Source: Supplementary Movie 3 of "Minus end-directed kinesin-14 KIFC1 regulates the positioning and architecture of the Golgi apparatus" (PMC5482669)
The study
KIFC1 is a minus end-directed microtubule motor with an N-terminal tail, a coiled-coil stalk and a C-terminal motor domain. The authors express full-length or truncated KIFC1 fused to EGFP in cultured human HEK293T cells, and also deplete KIFC1, to test what it does at the Golgi.

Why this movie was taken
It is one of a set of live recordings, one per construct. Cells were transfected with KIFC1 ΔN-EGFP (residues 142-673: stalk and motor, no tail) and imaged about 24 h later at 37 °C on a confocal microscope with a 63× objective. Green is the EGFP fusion protein; there is no Golgi or DNA marker. Single panel, 1 s per frame for about 60 s, no photobleaching. No scale bar is shown.

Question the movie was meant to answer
Where in the cell is KIFC1 without its tail, and does its distribution change over a minute?

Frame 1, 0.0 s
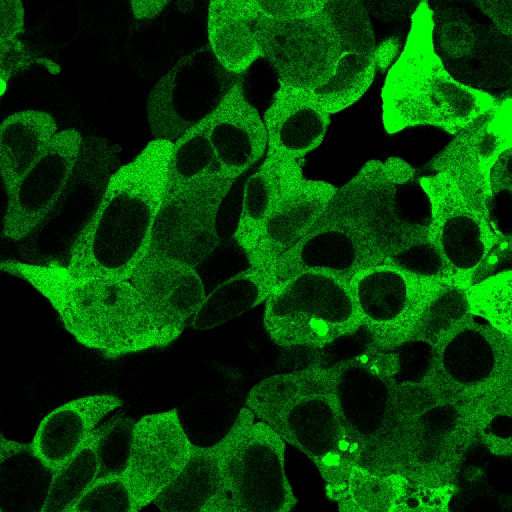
These HEK293T cells are making KIFC1 without its tail: the coiled-coil stalk, which pairs two motors, and the motor domain, which uses ATP to pull toward microtubule minus ends. In interphase many minus ends lie near the centrosome and Golgi. In other work, the missing tail carries a second, ATP-independent microtubule-binding site and a nuclear localization signal, so full-length KIFC1 can crosslink microtubules and enter the nucleus. The recording asks where stalk and motor go alone, and whether that changes within a minute.

At the start, the protein fills the cytoplasm of most expressing cells as a fine, diffuse haze, and most nuclei are dark ovals. That fits loss of the import signal, with the fusion, particularly as a dimer of roughly 170 kDa, probably too large to leak through nuclear pores. No clear microtubule filaments or consistent Golgi-like ribbon stand out, so most of the motor is probably soluble or only briefly bound. Small dark holes are probably vesicles or other organelles that exclude it. Expression varies widely, as expected after transient transfection, and the brightest cells are saturated, hiding their internal pattern. A few cells hold compact bright clumps, some beside the nucleus; these may be aggregates or protein gathered on an organelle, and without a Golgi marker I cannot tell which.

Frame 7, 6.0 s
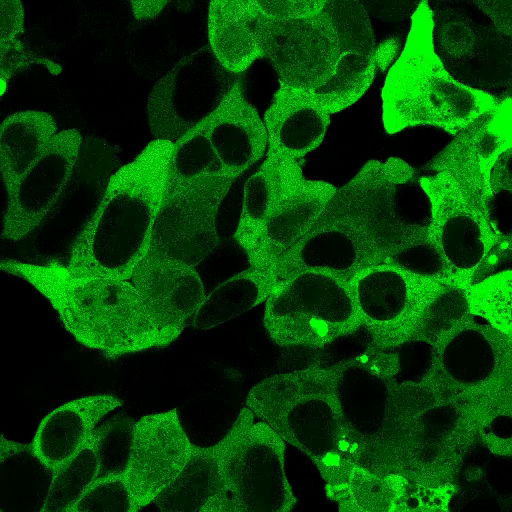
The tail-less motor keeps the same distribution over these six seconds. The cytoplasmic haze is not drawn toward the cell centre, no tracks or Golgi-like ribbon appear, and the nuclei stay dark. A steady haze need not mean still molecules: soluble dimers probably diffuse across much of a cell within seconds, but with no net flow the pattern stays constant, and without photobleaching that exchange is invisible. Any minus end-directed steps are probably too brief, or made by too few motors, to outweigh diffusion.

The exclusion from nuclei was set over the day of expression, so six seconds adds little to that evidence. A few cells do have a round, nucleus-like area nearly as bright as their cytoplasm, one with dark patches resembling nucleoli, so exclusion may not be complete in every cell, although overlying cytoplasm could look similar.

The bright clumps keep their places and shapes, which fits large aggregates or protein held on an anchored organelle rather than cargo in transit.

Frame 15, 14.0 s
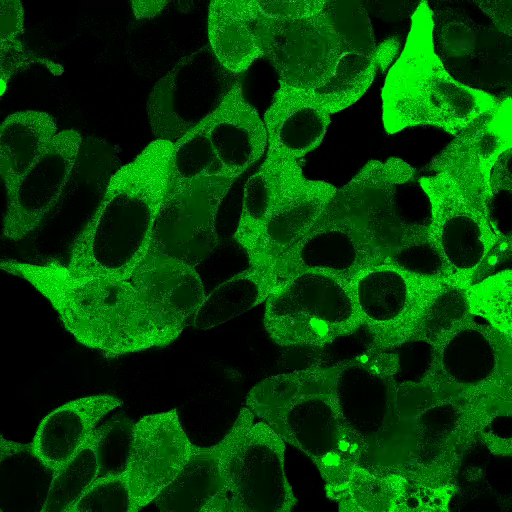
The tail-less motor is still at steady state: over these eight seconds the haze does not build up around the cell centre, no filaments or Golgi-like ribbon emerge, and the nuclei that were dark stay dark. Slight patchy dimming in the faintest cells is within noise and compression, so I don't read it as protein leaving. By 14 s the lack of redistribution mainly argues against fast, bulk movement toward minus ends. It cannot rule out a small bound pool hidden under the soluble one.

The cells themselves are only slightly active. The clearest change is at a thin process with a rounded tip, reaching into a cell-free space: its tip creeps outward by about one twenty-fifth of a nuclear diameter, and the swollen end holds about a tenth more fusion protein than at 6 s. Cytoplasm is probably being pushed or drawn into it, carrying the soluble motor along, although a small focus shift could add to the effect. Rounded lobes on another free edge beside a gap change outline hardly more than noise.

The clumps stay put. Near one group of them, a strongly expressing cell keeps a cluster of large round spaces without motor, probably vacuoles, perhaps a sign of stress from transfection or overexpression.

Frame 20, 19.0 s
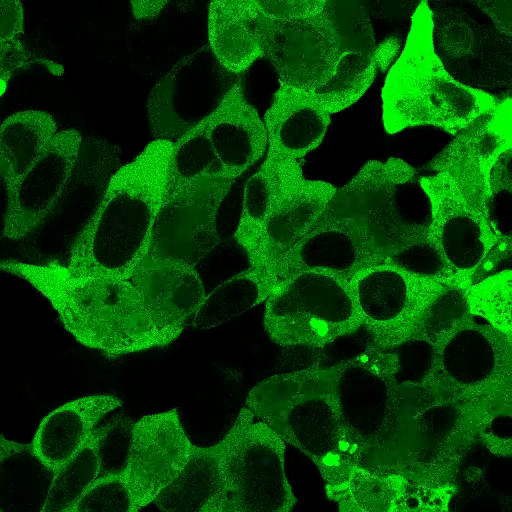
The soluble pool of tail-less KIFC1 remains at steady state: the cytoplasmic haze neither gathers at cell centres nor leaves them, and the dark nuclei stay dark. The new event is in a narrow cell squeezed between neighbours, where one of two bright clumps, still until about 15 s, runs away from the other by roughly a sixth of a nuclear diameter, mostly within three seconds, then slows. It travels along the cell's long axis, while its partner barely shifts. The larger clumps beside nuclei stay put.

Because only one clump moved, the cell as a whole did not drift. The protein may be held on a mobile vesicle or small aggregate pulled along microtubules, or the clump may be carried by local cytoplasmic movement. If the nuclei are 10 to 15 micrometres across, an assumption since there is no scale bar, the run reached about half a micrometre per second. Tubulin cargo carried by full-length KIFC1 in vitro moves at about 0.15 micrometres per second (PMC6037785), so endogenous dynein or another kinesin is a likelier engine than this fragment, if a motor is involved. Without a microtubule marker the direction relative to minus ends is unknown.

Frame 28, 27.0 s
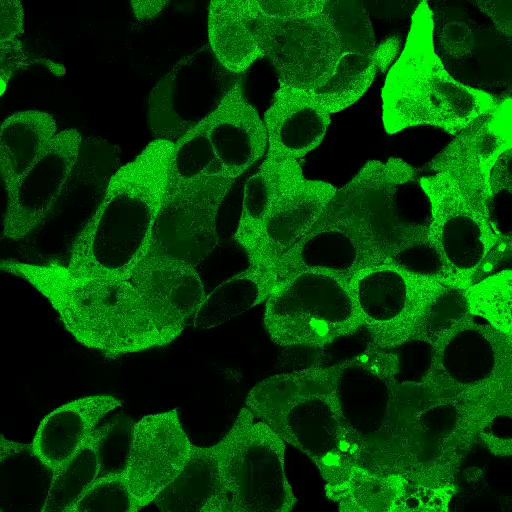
Tail-less KIFC1 stays at steady state. The cytoplasmic haze does not concentrate near nuclei or at cell edges, no filaments or Golgi-like ribbon appear, and the dark nuclei stay dark. By 27 s this further limits any slow net drift of the bulk pool, though a small bound fraction could still be hidden in it.

The clump that moved earlier has not continued its run: over these eight seconds the two clumps in the narrow cell keep almost the same spacing, shifting only slightly and together. Sustained transport of that clump now looks less likely. A short run followed by a pause, as vesicles on microtubules often show in other cells, remains possible, but so do confined wandering and local cytoplasmic movement. The larger clumps beside nuclei keep their shapes and positions, consistent with aggregates or an anchored organelle.

The lobes on the free edge reshape slightly again, probably through cortical actomyosin, with the haze still filling them.

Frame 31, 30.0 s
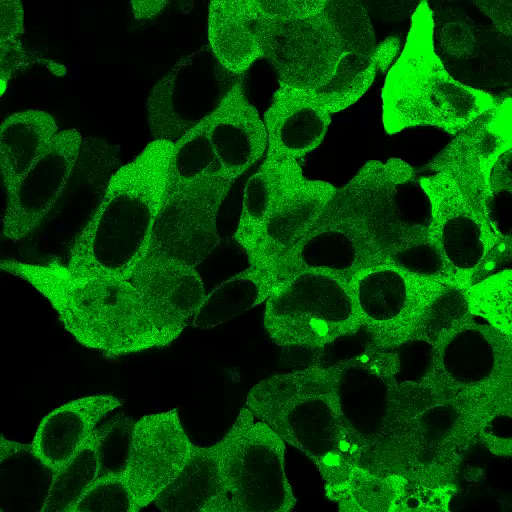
Tail-less KIFC1 remains at steady state over these three seconds. The cytoplasmic haze keeps its distribution, no filaments or Golgi-like ribbon appear, and the dark nuclei stay dark. So halfway through the recording, the stalk and motor still show no visible net accumulation toward the cell centre.

In the narrow cell, the lower clump edges back toward its partner by roughly a twentieth of a nuclear diameter. The step falls entirely in the last second, when the compressed video also refreshes its whole image, so its exact timing is uncertain. The partner and the neighbouring nucleus hardly move, so this is not whole-cell drift. A reversal weakens the case for steady one-way transport, but it does not by itself favour wandering: a vesicle or aggregate pulled alternately by opposing motors could also turn back, and so could one pushed by local cytoplasmic movement. So small a step cannot separate these options.

The larger clumps beside nuclei stay put, and the free-edge lobes barely change.

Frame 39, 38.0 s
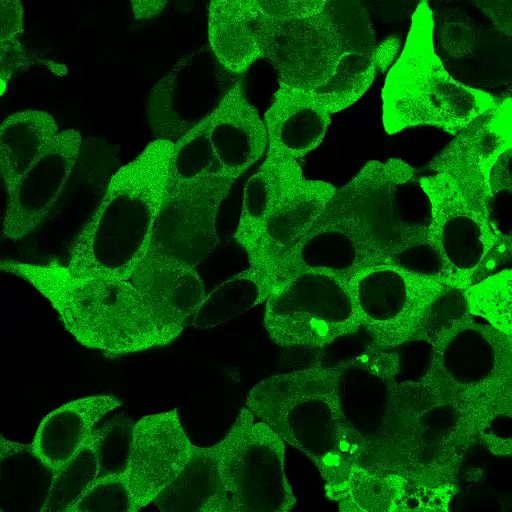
Tail-less KIFC1 keeps its steady distribution through these eight seconds in the cell bodies. The cytoplasmic haze does not gather beside nuclei, no filaments or Golgi-like ribbon emerge, and the dark nuclei stay dark. At 38 s this still fits a mostly soluble motor whose microtubule contacts, if any, are too brief or too few to produce visible net transport.

In the narrow cell the lower clump edges further toward its partner, again by about a twentieth of a nuclear diameter, almost all before 33 s, and then holds still. It has now separated, paused, partly closed and paused again, always mainly along the cell's long axis. Short runs by alternating motors and pushes from the cytoplasm would both look like this, since a narrow cell leaves little room for sideways movement.

The rounded tip of the thin process has now crept out by about a seventh of a nuclear diameter since the start. Its end holds about 40% more fusion protein while the neck behind it has dimmed, so cytoplasm with its soluble motor has probably shifted into the tip. A tiny spot near the boundary above the ring-like cell keeps its brightness. The larger clumps beside nuclei stay fixed, and the free-edge lobes only reshape slightly.

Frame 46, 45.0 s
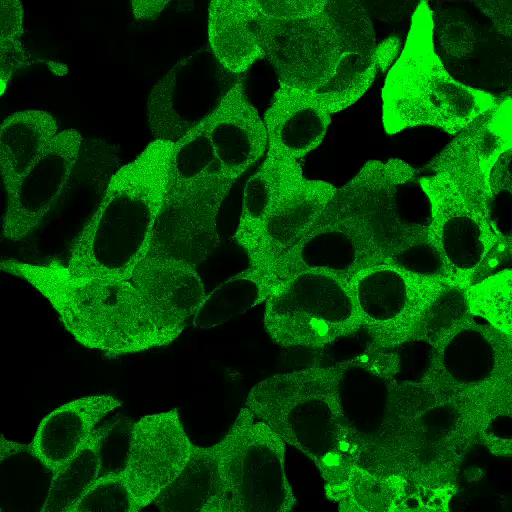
Tail-less KIFC1 is still at steady state at 45 s: the cytoplasmic haze has not shifted toward nuclei or cell edges, no Golgi-like ribbon emerges, and the dark nuclei stay dark. Fine streaks near the lower margin of the large spread cell look sharper, but only because the last frame preserves more detail. They could be membrane folds, and I would not call them microtubule binding.

In the narrow cell, the lower clump is still until about 41 s and then closes on its partner by a little over a twentieth of a nuclear diameter, spread over the last four seconds. Their spacing is now back to about what it was at the start. Repeated short movements along one line, separated by pauses, are what a cargo switching between opposing motors can do, but cytoplasmic jostling in a narrow cell remains possible.

The vacuole-like spaces in the strongly expressing cell keep their size and arrangement; small differences in their outlines appear only in that last, more detailed frame, so I do not read them as deforming compartments. The tiny spot above the ring-like cell is unchanged, which gives no sign of recruitment.

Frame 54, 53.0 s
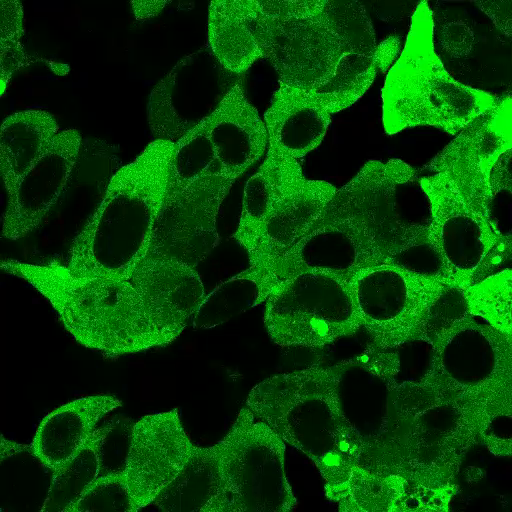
Tail-less KIFC1 remains at steady state at 53 s. The cytoplasmic haze fills the same cell regions, no Golgi-like ribbon emerges, and the dark nuclei stay dark, so the balance between the soluble pool and any bound pool shows no visible shift.

In the narrow cell, the lower clump has moved again, by a little under a tenth of a nuclear diameter, sideways and toward its partner, mostly after 49 s, while the partner hardly shifts. Its movement spread over several seconds makes delayed video updating unlikely. The clump has passed its starting point, and the pair is now closer together than at 0 s. Such persistent return in one direction is more than aimless jitter and fits a cargo moved by opposing motors, though slow cytoplasmic flow or a change in the cell's shape could do the same.

The thin process keeps extending: its rounded tip is about a fifth of a nuclear diameter beyond its starting point and still filling, while its neck stays dim. The vacuole-like spaces show no lasting change, and the fine streaks in the large spread cell have softened with the image detail. The free-edge lobes reshape only slightly.

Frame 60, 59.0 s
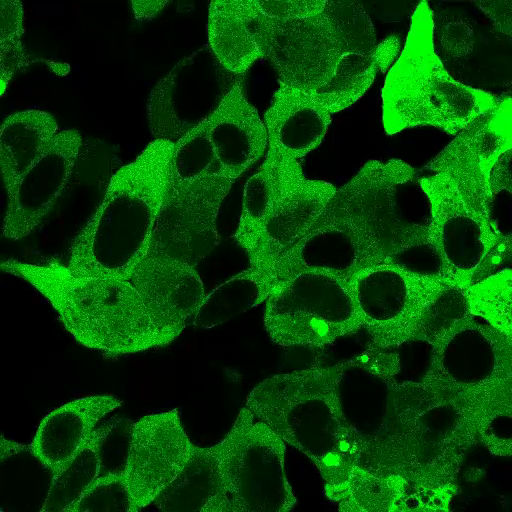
Tail-less KIFC1 ends the minute as it began, spread through the cytoplasm with most nuclei still dark and no gathering at cell centres or into a Golgi-like ribbon. In the narrow cell, both clumps nearly hold their spacing over these six seconds, so the lower one's return has paused. Its stop-and-go travel along the cell's long axis, out and then back past its starting point, does not settle whether motors or cytoplasmic movement drive it. The thin process hardly advances now.

Across the recording, stalk and motor alone therefore give no visible net transport. The motor is probably mostly soluble, with microtubule contacts too brief or too few to shift the bulk pool. In vitro, single KIFC1 dimers without the tail make only transient, static contacts with microtubules (PMC6037785), which fits. A small bound or Golgi-associated fraction could still be hidden, since there is no Golgi marker and no bleaching to reveal exchange. In the study's full-length recording, by contrast, most expressing cells appear to have bright nuclei and several carry filament asters, so both are probably tail-dependent, subject to the uncertain file identity.

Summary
These HEK293T cells hold tail-less KIFC1 mainly as a diffuse cytoplasmic pool. Its motor domain should step toward microtubule minus ends, but the absence of filaments or net gathering suggests that most dimers are soluble or bind only briefly. In vitro, single tail-less dimers make only transient, static contacts with microtubules (PMC6037785). Most nuclei are dark at 0 s and stay so through 59 s, at roughly a tenth to a quarter of the surrounding cytoplasm, which fits loss of the tail's nuclear localization signal. Large clumps beside nuclei hold still throughout.

The clearest internal movement is in one narrow cell. Its lower clump runs about a sixth of a nuclear diameter away from its partner, mostly between 15 and 18 s, pauses, then returns in steps from about 30 to 53 s and passes its starting point, so the pair ends closer than it began. Opposing motors or cytoplasmic movement could explain this. Elsewhere, a thin process with a rounded tip creeps outward by roughly a fifth of a nuclear diameter over the minute. Its end gains about half as much fusion protein again while its neck dims, probably because cytoplasm moves into it. Free-edge lobes draw back very slightly.

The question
KIFC1 without its tail is spread through the cytoplasm, largely excluded from most nuclei, with bright clumps in a few cells. Apart from the filling process, its distribution does not visibly change over a minute: the frames at 0, 14, 30, 45 and 59 s show the same pattern.

The movie answers clearly for this bulk pool, but only partly overall. A steady pattern cannot show whether molecules exchange, saturated cells hide detail, and without a Golgi marker a small Golgi-bound fraction could be missed. One minute also says nothing about slower changes. Two other recordings from the study help. In the full-length one, most expressing cells appear to have bright nuclei and several carry filament asters, so nuclear entry and visible microtubule binding probably need the tail. In the motor-only one, nuclei are about as bright as cytoplasm, as expected for a smaller protein that can leak in. The dark nuclei here therefore fit the larger tail-less dimer better than motor alone, although all these files were matched by order.

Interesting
A cell with a large, fixed clump has a nucleus indented on the side facing it (all frames). This could be an aggresome, misfolded protein collected near the centrosome, pressing on the nucleus. In the study's photobleaching recording of the same construct, a bleached part of a clump regains at most about a fifth of its signal by the end. Most of that clump's protein is therefore tightly held, as in an aggregate, though firm binding to an organelle is possible. I am fairly sure of the arrangement, but unsure of cause. Staining for vimentin, ubiquitin, γ-tubulin and a Golgi protein would test it.

Two dark nuclei lie side by side, separated by a thin band of cytoplasm, apparently within one cell. Their sections shrink by about a tenth over the minute, more than other nuclei, so they may be turning or moving through focus. Because KIFC1 helps organize spindles in other work, overexpression might disturb division, but HEK293T cells can be binucleate anyway and two adjoining cells are possible. Confidence is low. Membrane and DNA labels, with counts against EGFP-only controls, would test it.

The narrow cell's small clumps move while the large ones stay put, so they may be on vesicles or be small aggregates. In other cells, small aggregates of an overexpressed protein fragment move toward perinuclear aggregates and stop completely in nocodazole (PMC1090566). The movement is real, but its driver is unknown. Faster imaging with membrane and microtubule markers, plus nocodazole, dynein inhibition or an ATPase-dead motor, could separate transport from jostling.

